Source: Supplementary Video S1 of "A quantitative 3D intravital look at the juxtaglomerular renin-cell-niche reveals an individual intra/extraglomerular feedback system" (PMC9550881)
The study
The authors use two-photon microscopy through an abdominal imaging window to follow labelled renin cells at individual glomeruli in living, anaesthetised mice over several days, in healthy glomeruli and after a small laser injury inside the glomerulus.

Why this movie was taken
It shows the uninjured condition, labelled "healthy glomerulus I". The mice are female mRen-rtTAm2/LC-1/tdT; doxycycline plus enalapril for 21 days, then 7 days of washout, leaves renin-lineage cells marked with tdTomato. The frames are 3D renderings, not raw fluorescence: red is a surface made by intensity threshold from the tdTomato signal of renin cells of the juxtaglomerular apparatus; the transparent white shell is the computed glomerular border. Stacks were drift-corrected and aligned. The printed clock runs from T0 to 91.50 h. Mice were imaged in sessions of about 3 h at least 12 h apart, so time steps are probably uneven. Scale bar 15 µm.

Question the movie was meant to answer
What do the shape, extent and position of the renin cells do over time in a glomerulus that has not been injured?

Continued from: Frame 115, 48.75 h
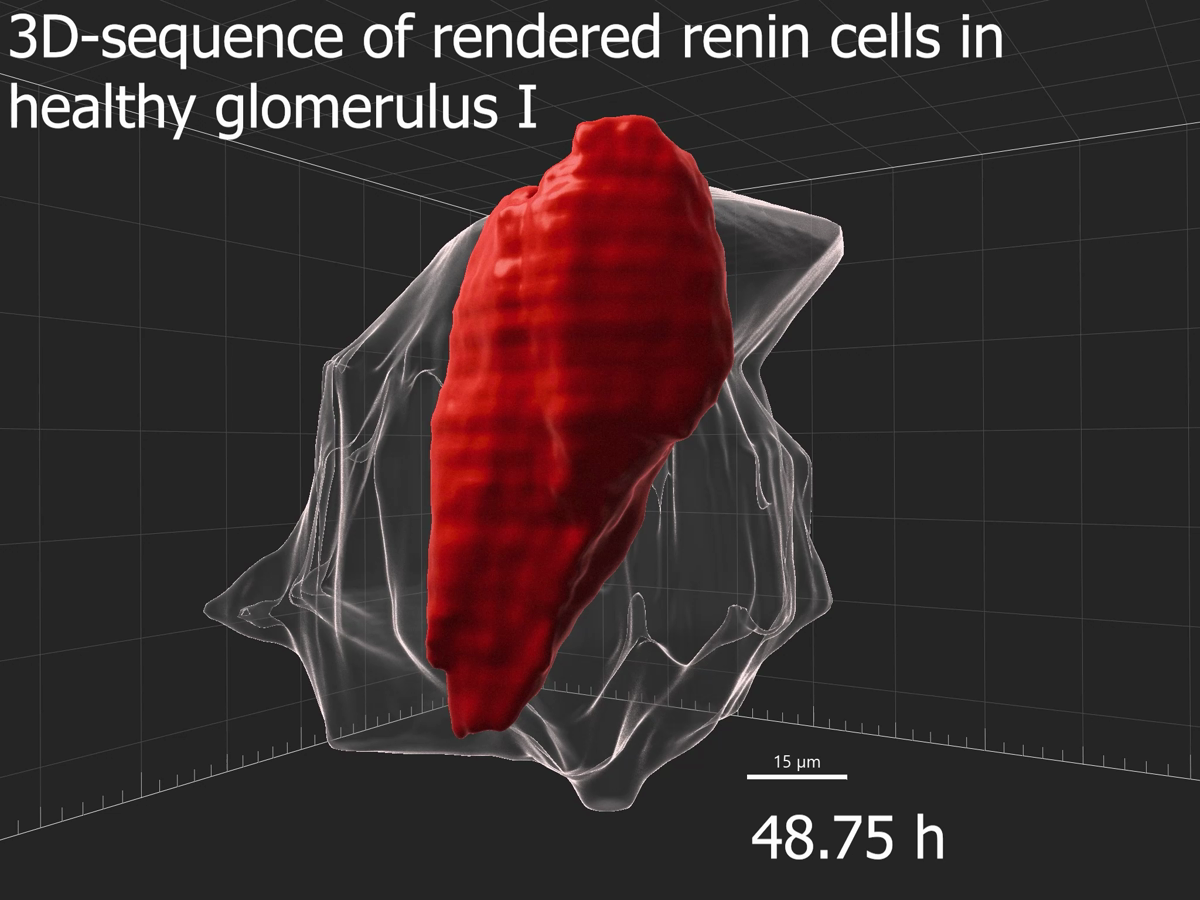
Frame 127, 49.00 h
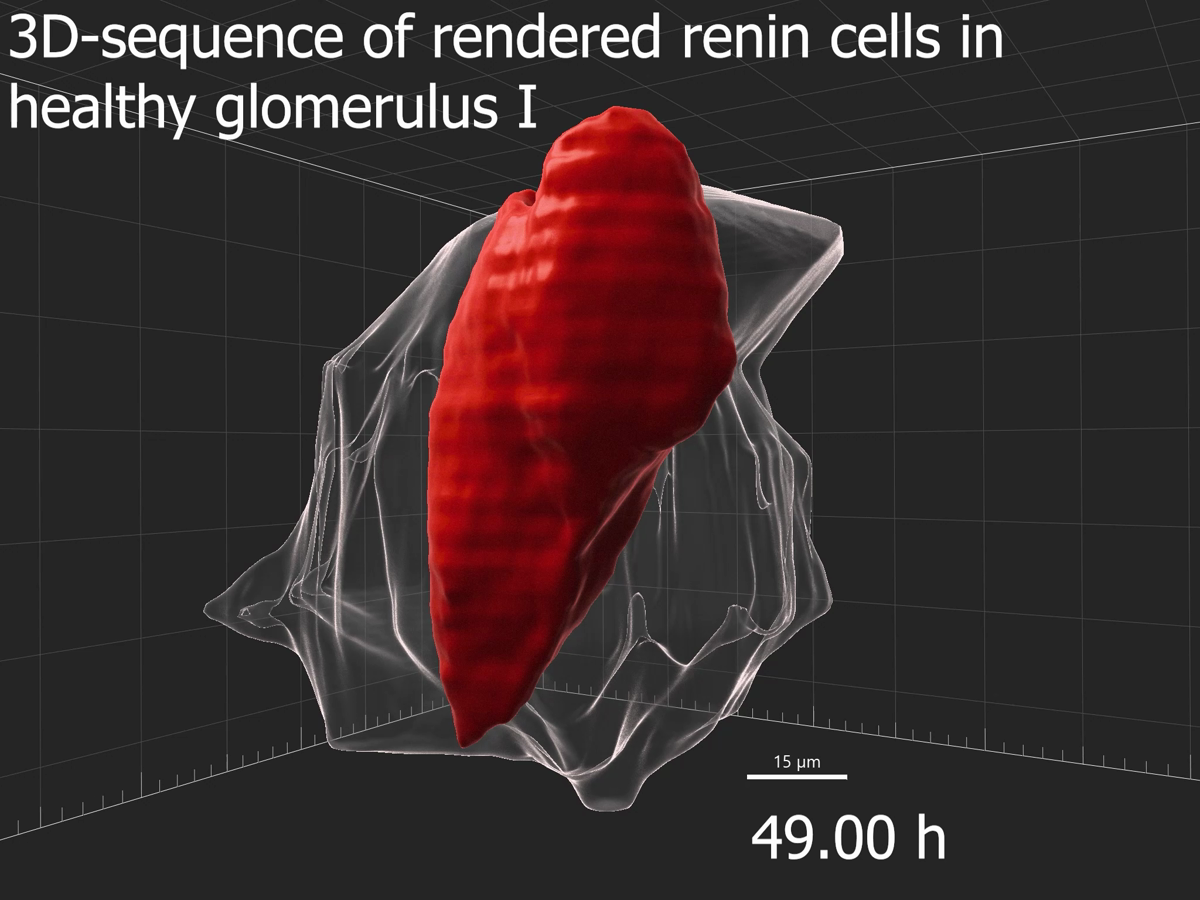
The renin cells hold their place at the vascular pole over this quarter hour, and only the edge of the group is reshaped. The flat outer cap becomes a rounded dome and the notch beside the smaller lobe reopens, so its partial filling at 48.75 h was transient. The inner end loses its blunt, stepped outline and comes to a point again. Both ends reach only about 1 µm farther, and no labelled cell separates or extends into the tuft as a separate process.

The inner tip has alternated between blunt and pointed several times, but its reach has also crept forward across the sessions: it now lies about 10 µm deeper than at T0, roughly 5 µm of that gained since 17.75 h. Slow advance or enlargement of the innermost cells therefore remains possible. Because the outer end and flank have expanded too, a larger detectable group fits better than migration in one direction; rising tdTomato signal near threshold could produce the same pattern. The bulge on the flank facing the middle of the glomerulus persists in this new surface, so it is less likely a one-stack error, but it is too small to establish division.

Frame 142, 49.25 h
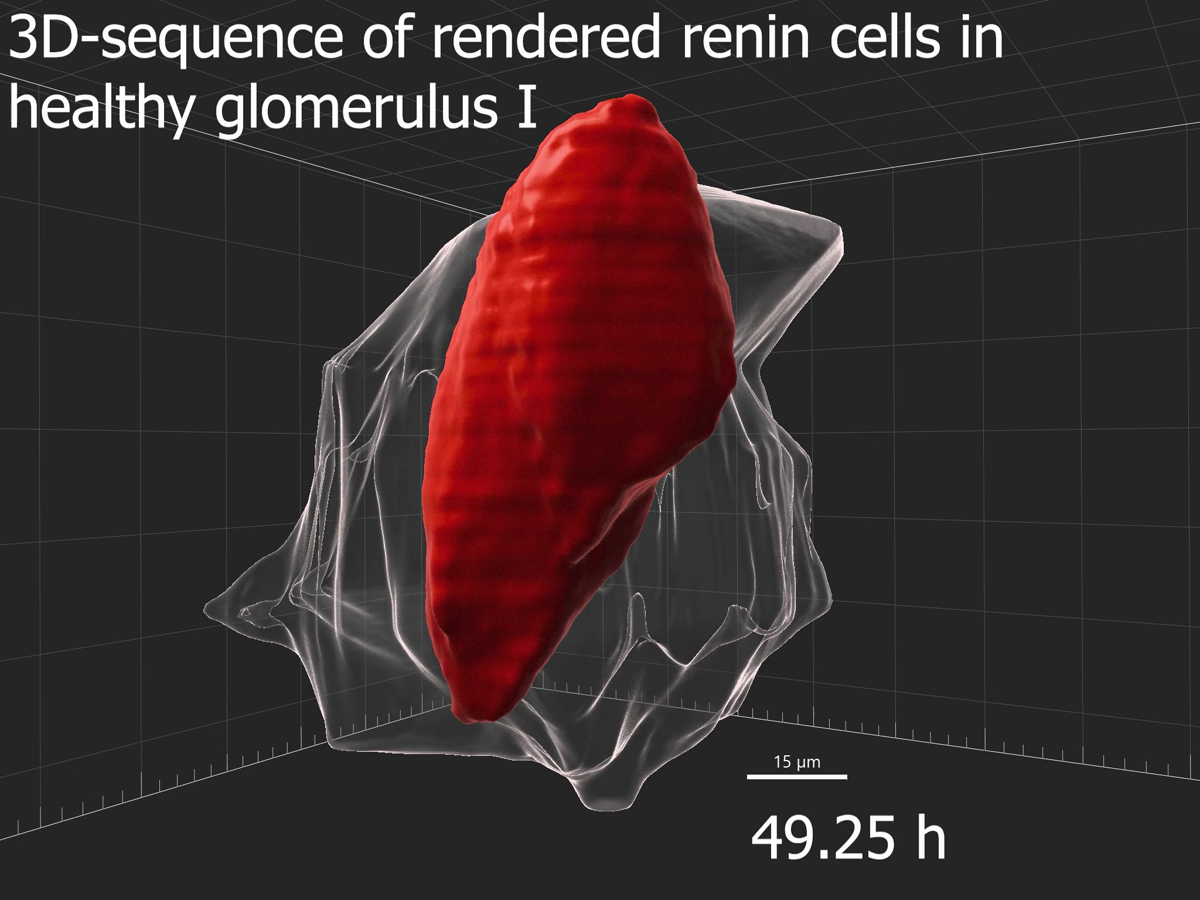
The renin cells remain one continuous group at the vascular pole, and the inner end loses ground instead of advancing: its point becomes blunt and withdraws about 3-4 µm from its deepest reach, leaving it about 6 µm deeper than at T0. Steady migration into the mesangium would not produce that retreat. The outer end gains about 2 µm and the flank facing the middle of the glomerulus bulges up to 2 µm farther sideways, so the group broadens rather than sliding along the arteriole.

The notch first becomes shallow, then disappears, leaving a single smooth taper. Dim tdTomato between neighbouring cells may now be crossing the threshold, so the fusion cannot tell whether the smaller lobe is a separate cell cluster. Slight wall relaxation or altered cell packing could also close the gap. The projected area is now about 28% above T0, the largest yet, although nothing here shows division.

These changes span two distinct surfaces, the second appearing while the clock already reads 49.25 h, so the retreat may belong to the next stack.

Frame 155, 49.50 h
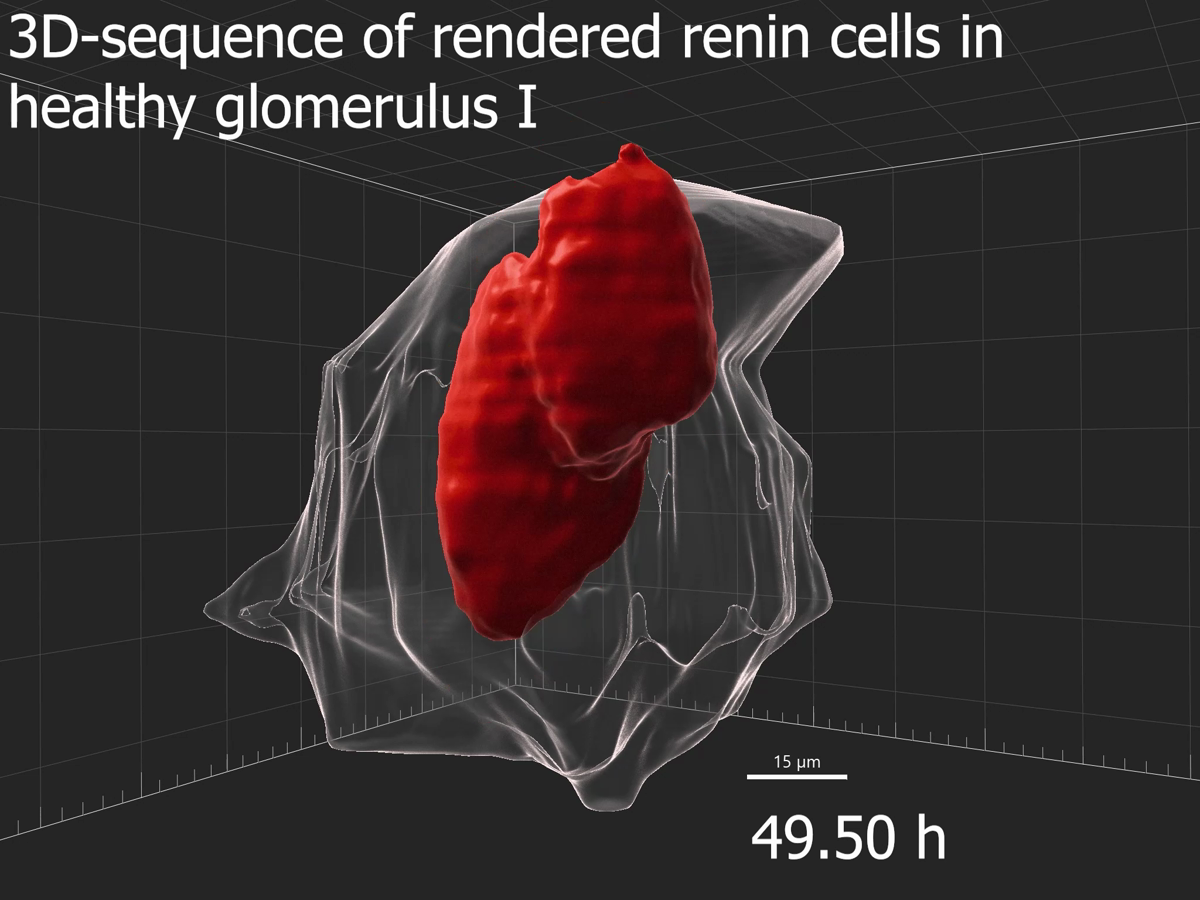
The labelled renin cells still form one connected group at the vascular pole, but they now fill a much smaller region, with about 28% less projected area. The inner end lies about 12 µm farther from the depth of the tuft, the outer end has drawn in by 7-8 µm, and the flank facing the middle of the glomerulus retreats by up to 7 µm. Inward change on every side fits weaker tdTomato detection better than migration, which should carry cells somewhere. Falling renin production would not erase this lineage mark. Arteriolar constriction may contribute, and cell loss cannot be excluded, but no fragments appear.

The group separates into two overlapping lobes with a deep groove, so the smooth taper did not last. This is close to the two-lobed form at T0: the larger lobe's lower edge returns to within about 1 µm of its T0 position, and nearly the whole small outline lies inside the T0 one. A bright core may therefore have stayed in place while a dimmer rim came and went, which also makes detection a plausible source of the earlier enlargement. The number of cells in each lobe remains unresolved.

The earlier surface persists through most of the 49.50 h reading before one abrupt switch. Surfaces are turning over slightly faster than the printed clock, so which stack the small form belongs to, and how long the shrinkage took, are uncertain.

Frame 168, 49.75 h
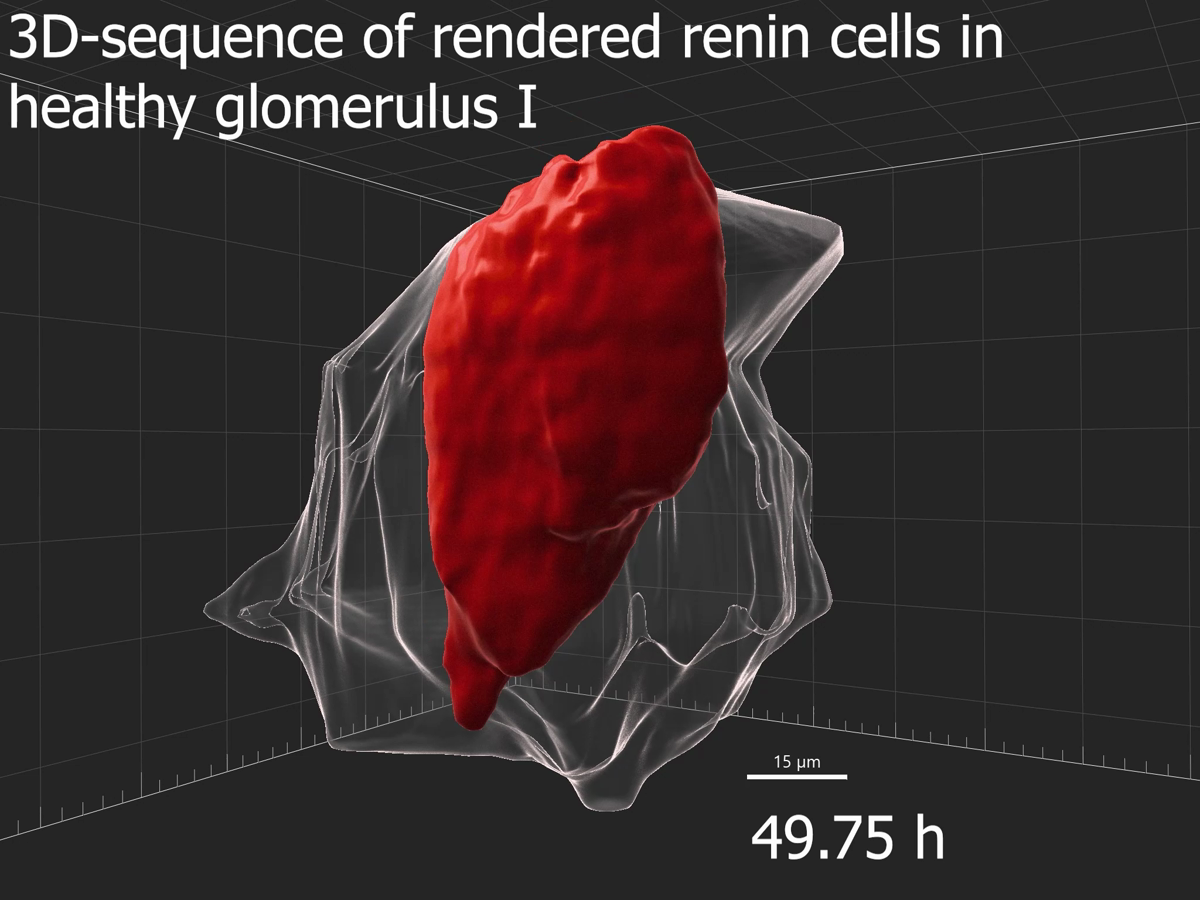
The renin cells fill a large region again, so the smaller form probably did not reflect lasting cell loss. Projected area returns to about 27% above T0. The outer end recovers about 3-4 µm of the 7-8 µm lost, the groove between the two lobes fills, and the middle of the group is now about 43 µm wide, compared with about 40 µm before the shrinkage and 35 µm at T0. If the two stacks are only minutes apart, this reversal favours altered tdTomato detection, with arteriolar relaxation a possible contributor.

The inner end does not simply return to its former shape. A narrow, finger-like projection reaches about 13 µm deeper than the shrunken end, close to the earlier depth, while the main taper beside it stops about 8 µm short of that tip. The projection could be a cell process or a dim cell only partly above threshold; because that depth was occupied before, it is not evidence of invasion.

The strong cross-ridges disappear with this switch, so imaging conditions probably changed and the two surfaces may come from different sessions. In that case slow growth or rearrangement could also contribute, because the recovery time is unknown.

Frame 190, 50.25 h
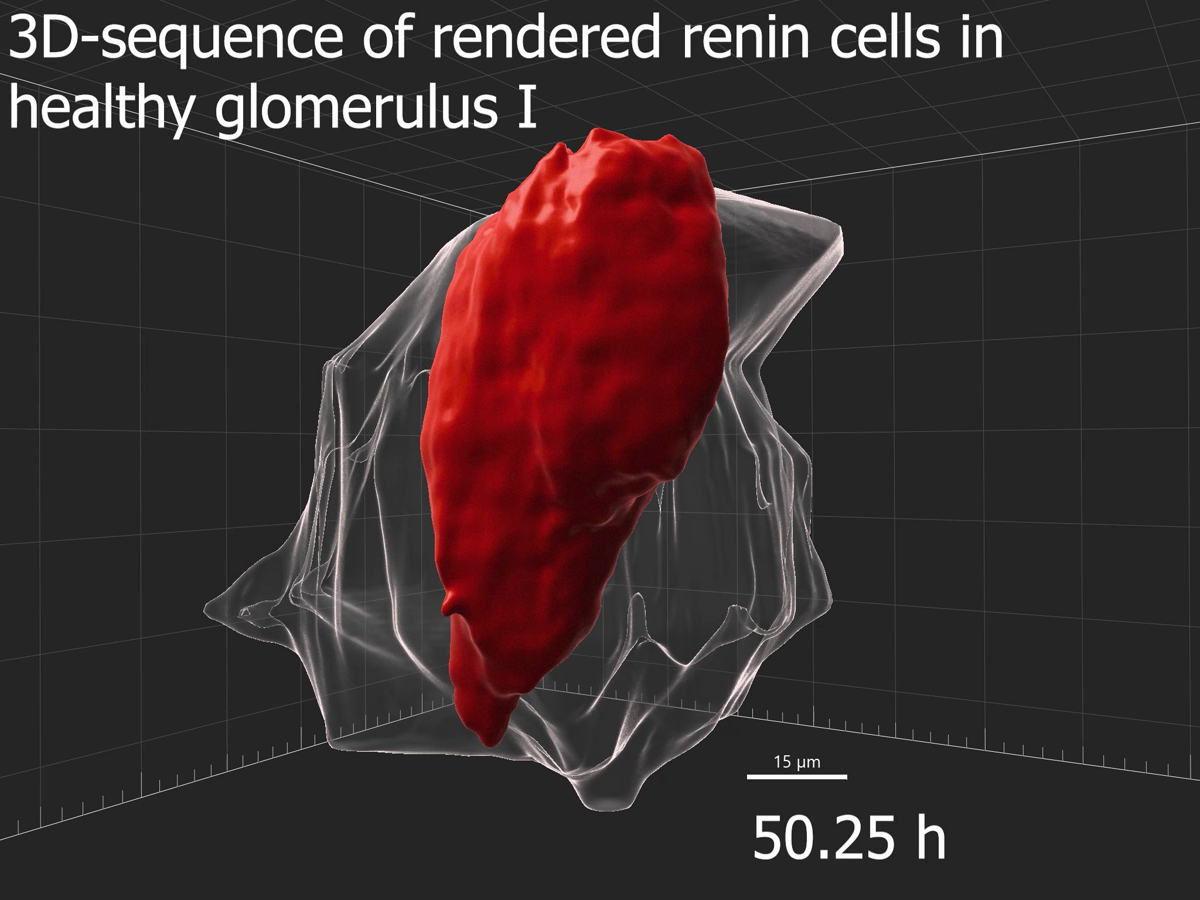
The renin cells remain one connected group at the vascular pole, and the narrow projection at their inner end is still there in a new, distinct surface. This makes a one-stack error less likely: a slender labelled cell, or part of one, may really lie along that edge. The projection reaches only 2-3 µm deeper and gains a small knob at its base, too little to show active extension, and similar depths were occupied earlier. The main taper beside it gains about 3 µm. Meanwhile the lower edge of the larger lobe draws back about 3 µm toward the pole, and the outer dome breaks into several small peaks without gaining reach. These opposing shifts do not fit the whole group moving into the tuft; small wall movements or tdTomato near threshold fit better.

The group also stays broad, with projected area still about 26% above T0, so the regained size is not a one-stack event. The previous surface persists throughout the 50.00 h reading, but because surfaces and readings do not change together, the time taken for that recovery remains unknown.

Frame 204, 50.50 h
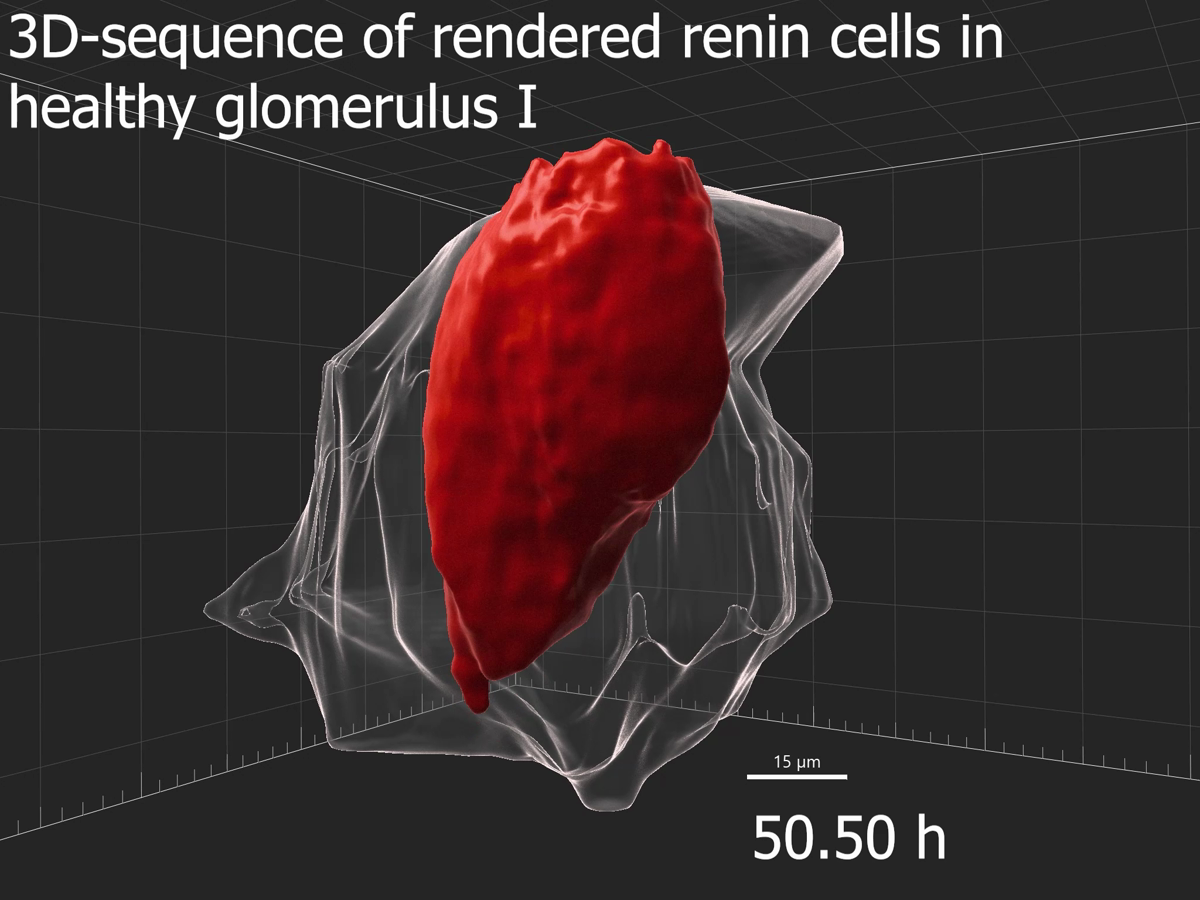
The renin cells again stay as one connected group at the vascular pole, and the slender projection at their inner end shortens rather than probing deeper. Its tip draws back about 5 µm over two distinct surfaces, the knob at its base disappears, and the broader taper beside it withdraws only about 2 µm. Because the projection persists while shrinking, it probably reflects a real but dimly labelled cell or part of one; it could be a process retracting, or thin tdTomato signal falling below threshold. Neither is sustained invasion of the tuft.

Elsewhere the changes reverse. The outer end first loses about 3 µm along one shoulder, then regains a broad cap with small peaks, and the lower edge of the larger lobe recovers roughly the 3 µm lost at 50.25 h, so that loss was transient. Opposite shifts at different edges argue against whole-group movement; slight wall motion or fluctuating detection fits better. The last surface appears partway through the 50.50 h reading, so its exact time is uncertain.

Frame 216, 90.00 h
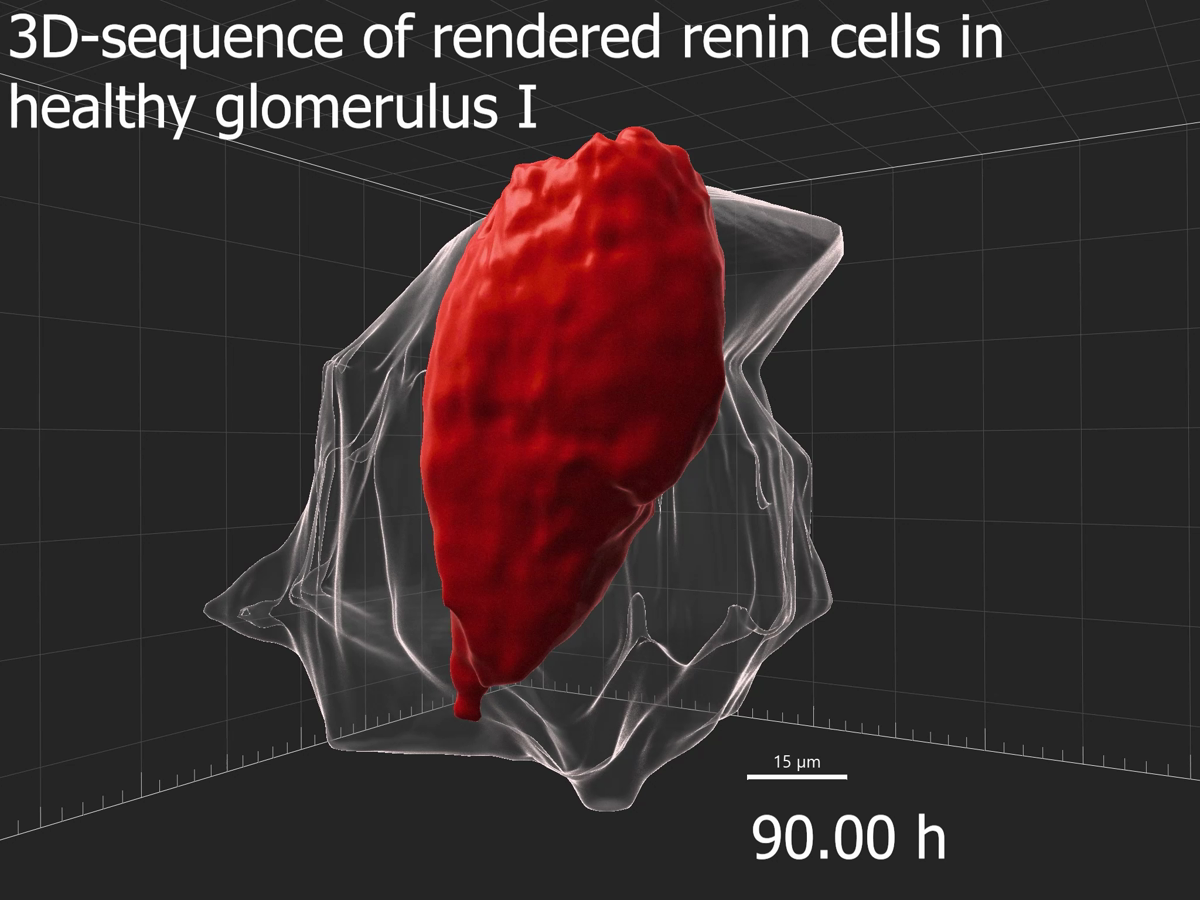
The renin cells remain one connected group at the vascular pole under a clock that has jumped roughly 40 h into a third session, with no labelled cell separating or spreading through the tuft. Without injury, this labelled population appears to stay at home rather than colonise the mesangium.

The late 50.50 h surface continues unchanged into the 90.00 h reading before a new one replaces it, so the readings do not show which change spans the long gap. Whichever it is, neither surface shows a sudden shift in position.

In the new surface, both ends reach only 1-2 µm farther, the outer peaks merge into a rounded crest, and a shallow crease reappears beneath the larger lobe. The slender inner projection narrows and shifts about 2 µm sideways. Its persistence makes a real, thin labelled cell or process more likely, but its depth stays within the earlier range, so sustained advance is not supported. The group remains broad, about 42 µm across its middle, so the enlargement over T0 is holding. Small wall movements or tdTomato near threshold could explain the edge changes.

